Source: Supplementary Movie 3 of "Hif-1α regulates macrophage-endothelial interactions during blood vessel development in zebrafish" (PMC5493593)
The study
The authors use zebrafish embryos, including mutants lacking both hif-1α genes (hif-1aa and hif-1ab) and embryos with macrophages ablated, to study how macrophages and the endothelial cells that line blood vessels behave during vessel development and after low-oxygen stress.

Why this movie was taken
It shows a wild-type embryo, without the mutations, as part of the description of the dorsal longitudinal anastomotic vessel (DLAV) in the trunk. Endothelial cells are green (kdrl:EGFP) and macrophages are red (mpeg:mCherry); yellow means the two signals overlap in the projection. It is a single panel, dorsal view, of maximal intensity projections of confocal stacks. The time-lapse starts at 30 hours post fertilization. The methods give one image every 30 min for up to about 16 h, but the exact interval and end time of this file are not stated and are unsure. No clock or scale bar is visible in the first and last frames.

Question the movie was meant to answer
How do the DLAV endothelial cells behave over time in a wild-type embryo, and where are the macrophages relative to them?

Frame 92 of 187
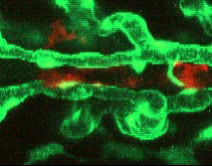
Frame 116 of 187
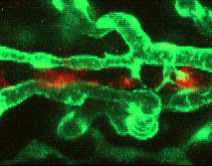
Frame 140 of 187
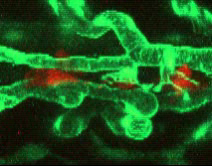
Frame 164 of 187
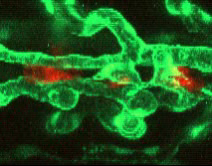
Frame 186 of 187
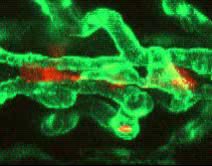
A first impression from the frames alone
The two sprouts from one tube seem to join each other, and the window they enclose then shrinks. Frames show: both sprouts leave the same tube. By about 133-140 a kdrl:EGFP strand runs along the midline between their feet, so the parent tube, the two sprouts and the strand enclose a window. The window becomes triangular by 154-164 and is a small remnant by 186, while a dark seam runs between much of this endothelium and the far tube. Inference: the plexus here may grow by same-side sprout-to-sprout anastomosis followed by sheet-like zippering, which widens one tube across the midline, rather than by two independent left-right bridges. Closing a tissue pillar this way would be like intussusception in reverse. The background describes nothing like this.

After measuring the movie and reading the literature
Two vessel sprouts seem to join, closing a gap
In one young zebrafish, two sprouts from the same vessel seem to join and the one gap they enclose nearly closes, but a true junction could not be tested, one sprout also reaches the opposite vessel, and loops that form and close this way are already known from another fish vessel bed.

One embryo, one window, 12 distinct pictures: that is all the evidence. No test of a junction, lumen, flow or depth can be run on this single projected movie, and the closure has no repeat (0 of 5 other movies).

Two endothelial sprouts leave the same DLAV tube and enter the space between the left and right tubes. The first reader said that they join each other by frames 133-140 and that the window between them then shrinks. The shrinkage is confirmed. The joining is seen later than stated and is less certain.

In frames 125-143 the window's floor cannot be separated from the far tube's wall. From frame 149 a bright edge, a darker valley and the far wall appear as separate features, for example 205, 86 and 163 grey levels at frame 161. Against this, the two merge again at x 146-149 in frame 155, and some columns stay merged in frames 161-173. Contact with the far wall therefore persists in places. By frame 185 a continuous near-side band runs above a dark seam.

Window area falls 6- to 15-fold between frames 137 and 185, depending on threshold, with a small rise between 149 and 161. It never closes fully. Drift is sideways and does not explain it.

The right sprout also runs to the far tube's right segment and seems to merge with it, so same-side joining does not replace left-right bridging here. Part of the seam is a stretch where the far tube dims unevenly, from 130 to 51 grey levels; thinning and a change of depth cannot be told apart.

My best explanation is fusion of two sprouts followed by near-obliteration of the mesh (about 55%). Contact through the far wall (about 22%) and overlap in depth (about 18%) remain open. Cause and any macrophage role are untested.

Control Movie 1 shows sprouts reaching toward each other without a clear join. The ablated and mutant movies show none that join, though Movie 5 has short transient stubs.

Figure 6a shows this very site and marks the facing feet as filopodial extensions. The text read does not describe the join or closure. Figures 2 and 5, which concern the DLAV, were not opened.

The idea is known in kind. In the subintestinal plexus, loops form by fusion of sprouts from one vein, and 14 of 74 close by collateral fusion, likened to reversed intussusception. What is left is the DLAV as a possible site, and a DLAV paper that I could not find may hold it already.

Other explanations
1. Contact made through or on the far wall, with the edge still attached in places, so that no direct sprout-to-sprout junction is needed. For: merged peaks in frames 125-143 and at some columns in 155-173. Against: separate edge in most columns later. About 22%.
2. Overlap in depth: widening sheets at different z shade the window without a junction. For: only a projection exists. Against: the window keeps a sharp outline and narrows from both sides. About 18%.
3. The late edge is only the far wall, or drift/display/saturation makes the shrinkage. Against: two peaks; three thresholds agree from frame 137; drift is sideways. About 5% together.
Separate point: ordinary left-right bridging. The right sprout appears to do both, so 'rather than two bridges' is not supported; no clear bridge was seen for the left sprout.

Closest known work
PMC4401649 (Lenard 2015; opened) is nearest. In the zebrafish subintestinal vein plexus, loops form by fusion of sprouts from one vein, and 14 of 74 loops close by collateral fusion, which the authors say resembles reversed intussusception. Same: both steps and the analogy. Differs: other vessel bed; a cross branch fuses to a neighbouring branch.
PMC10706262 (opened): caudal vein plexus; sprouts fuse into pillars, 26 of 78 pillars vanish, 17 by merging with a wall or mesh.
PMC6026200 (opened): caudal plexus sprouts interconnect; later pillars form and fuse.
PMC8977097, PMC11564304 (not opened; abstracts only): earlier joining that builds the DLAV.
Zygmunt 2012 on DLAV interconnectivity, a lead from memory, was not found and may already contain this case.
LEFT AS NEW: only the DLAV as a possible site, n = 1.

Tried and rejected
Repeated frames: 187 reduce to 31 pictures. Drift: sideways, cannot explain shrinkage. Thresholds: 70 and 90 leak into other gaps before frame 137, so only 50 is usable at 119-131, and none before 119. Brightening of the window's edges can exaggerate the loss at low threshold, so the 6-fold figure is the cautious one. A full-width stitching seam at the window's straight top edge was not found. The Fig. 6a clock (up to 22 h) does not fit 31 pictures at 30 min, so no times are given. Corrected from my first version: the valley range at frame 185, the single 15-fold figure, the claim that Movie 5 has no sprouts, and omission of the merged columns.

